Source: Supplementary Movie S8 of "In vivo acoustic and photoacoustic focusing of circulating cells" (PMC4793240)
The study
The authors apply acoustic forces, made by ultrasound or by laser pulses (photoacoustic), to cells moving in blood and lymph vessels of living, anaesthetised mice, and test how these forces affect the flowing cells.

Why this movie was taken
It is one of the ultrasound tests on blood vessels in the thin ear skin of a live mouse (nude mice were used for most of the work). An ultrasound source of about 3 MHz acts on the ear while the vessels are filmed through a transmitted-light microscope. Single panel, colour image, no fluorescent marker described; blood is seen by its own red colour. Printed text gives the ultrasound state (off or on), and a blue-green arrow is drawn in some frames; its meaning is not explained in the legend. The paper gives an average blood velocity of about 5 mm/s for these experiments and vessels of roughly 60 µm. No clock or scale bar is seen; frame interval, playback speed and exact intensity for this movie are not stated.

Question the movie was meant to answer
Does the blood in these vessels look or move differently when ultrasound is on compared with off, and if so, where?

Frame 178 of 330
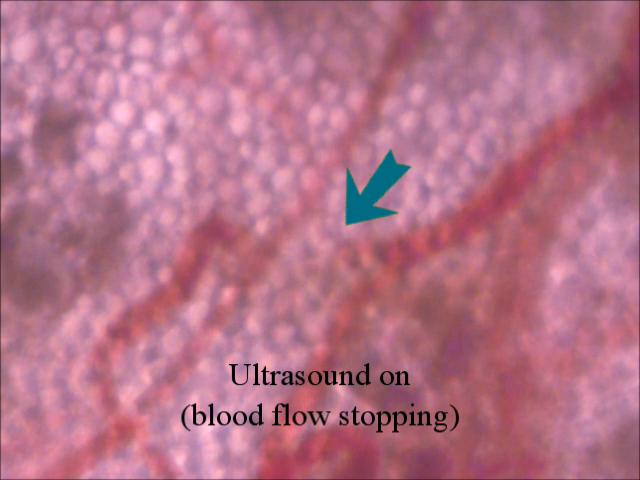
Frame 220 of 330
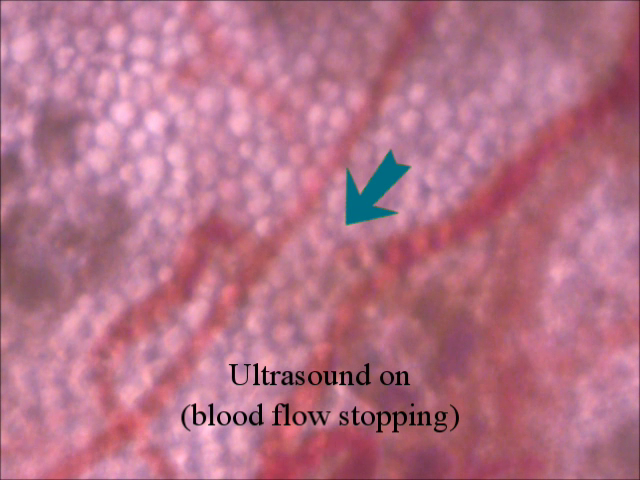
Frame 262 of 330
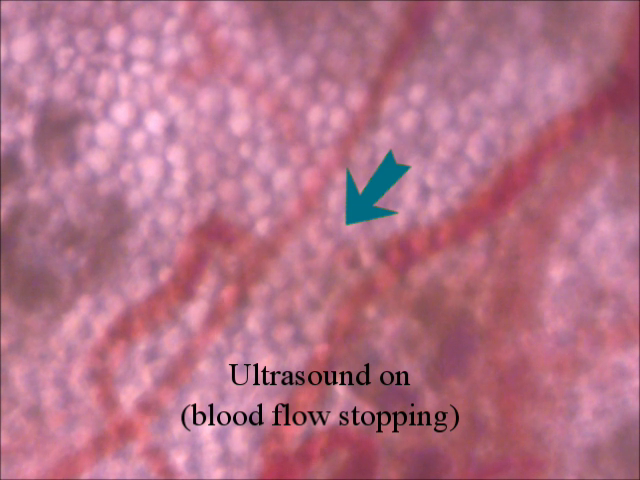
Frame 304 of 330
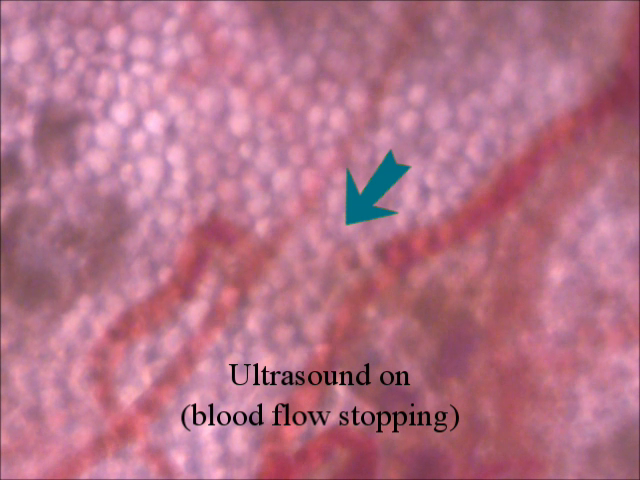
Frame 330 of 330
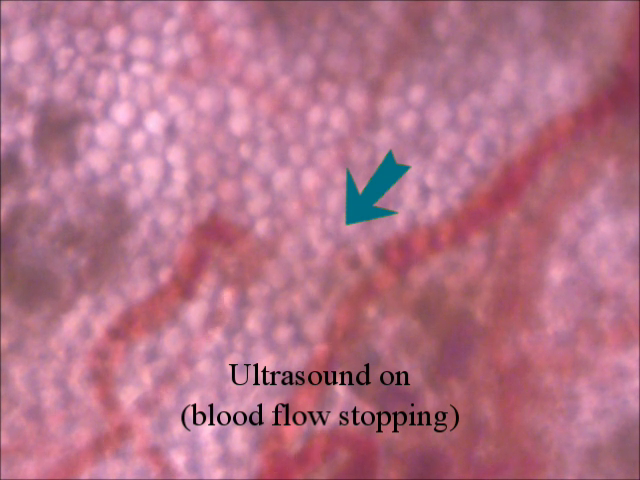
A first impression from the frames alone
One route stalls, refills forward, then reverses while the ultrasound label stays on. Frames: a red-cell-rich front refills the straight limb and then the upper branch (178 to about 196). Bands later stop and drift back (from about 248), and a pale front runs in the opposite direction through both vessels (296 to 313). At rest, every readable packet went toward the junction. Known: in networks, a small change in pressure can reverse flow in a segment whose two ends are nearly balanced. Inference: losing the connection may have left this route close to that balance. The response is therefore a redistribution that keeps changing, not the simple stopping named in the label.

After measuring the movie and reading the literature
Flow in a side vessel reverses repeatedly
In one film of a mouse ear, while ultrasound is labelled on and one small vessel empties, blood in a crossing vessel does not simply stop: it halts, drifts backwards, surges forward, halts and drifts back again, ending with a pale front sweeping backwards, although it was already slowing before the label.

This is one route in one movie with one ultrasound-on period. No repeat, sham, off-return or wider view exists here, so the cause cannot be tested. The one test that could be run, whether slowing starts with the label, went against ultrasound or the closed connection as sole cause.

The movie is titled as ultrasound stopping blood. In the labelled connection that is what appears: its red-cell signal falls from frame 136-138 and stays low. The route crossing beside it, a straight limb and the upper branch in line with it, does something else.

Plotted against time, blood packets along this route appear as sloping streaks. Before the label the readable streaks run up the straight limb and on into the upper branch, which therefore drained away from the junction, a correction to the first reader. They slow before the label, from about 66 to 33 to 14-20 px per different picture. After it they stop near frame 156, drift back until about 172 (missed by the first reader), and surge forward at 180-196. They stop again near 247 and go back from about 253, first at 3-4.5 px and then faster. From 295 to 311 a pale front sweeps the route from the top down (r -0.98).

In the upper branch 10 windows, belonging to two episodes, pass the time-shuffled threshold as backward flow, and none does on two parallel off-vessel lines. In the straight limb none of 14 passing windows is backward and one parallel line gives 11 false detections; there the evidence is streaks, one ridge track and the front. The same test did not detect the final front. The observation is confirmed with those limits.

A segment with nearly equal end pressures can reverse with small changes, and losing the connection could leave it so; I give this about 0.45. A spontaneous change is a strong rival because of the earlier slowing. So is pressure or heating from the source: tissue begins to shift at the label and peaks near frame 190, when the outer loop's drift turns.

The three other in vivo movies give no clear repeat. The source passages I read, Fig. 4c and the supplement text describe only stopping. Flow reversal in connected vessels during ultrasound is already reported with microbubbles (PMC9800738; PMC10945333), and oscillation of a redundant link is modelled (PMC9270315). What is left as new is a single bubble-free mouse-ear case with a forward refill between reversals: a new case of a known kind, cause open.

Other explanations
1. Spontaneous or systemic slow change (vasomotion, anaesthesia, pressure) already under way: about 0.25 alone. For: slowing before the label. Against: no confirmed reversal before it, though the direction is unreadable in many of those frames; standstill follows it.
2. Mechanical or thermal effect of the source on tissue (compression, radiation force, moved transducer): about 0.2. For: tissue shift starts at the label, peaks near 190 and relaxes, and outer-loop drift turns at 188-194; the paper stopped flow by moving the source. Against: the second reversal and the front come during slow relaxation.
3. Direct acoustic drag in the route: about 0.05. A steady field would not change sign, unless its strength changed.
4. Aliasing, drift, focus or splice: about 0.05. Slow bands can be followed and the front is one edge; direction in the fastest phases cannot be read.

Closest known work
Nearest, PMC9800738 (opened, passages): ultrasound with microbubbles in tumour microvessels in a dorsal skinfold chamber; flow reversal during exposure, also in connected up- and downstream vessels, often followed by shutdown. Same: ultrasound, living microvessels, reversal in connected vessels, stopping. Different: bubbles and focal vessel damage. Left as new here: reversals in a mouse ear with no bubbles described, at a stated peak negative pressure of 0.1-0.3 MPa or less, with a forward refill between them, in one run.
PMC10945333 (opened, passages): microbubbles in chick membrane; transient and sustained reversals, also in up- and downstream network vessels; less frequent in mice.
PMC9270315 (opened, passages): theory of flow oscillation in a network with a redundant link; model only, no occlusion.
PMC10581236 (opened, passages): targeted capillary occlusion; no reversal passage found; its references name Schaffer et al. 2006 on redistribution after surface-vessel occlusion, which I could not open and know only by title.

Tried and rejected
Frame-to-frame correlation locked onto fixed structure at zero and gave apparent -34/-35 at 119-125, an alias by my reading; replaced by sheared-stack estimates with time-shuffled and off-vessel nulls. That test fails the straight limb for backward motion (0 of 14 detections; 11 false ones on one parallel line) and missed the final front, so the upper branch carries the statistics. Ridge tracking before about frame 241 wandered and is not used. A splice and tissue drift were tested and rejected as sources of the movement. Tissue drawn towards a contracting vessel was tested: displacement is mainly a common up-and-right shift with little divergence (-0.064 px per 100 px), so it does not show local contraction and does not exclude a small one.

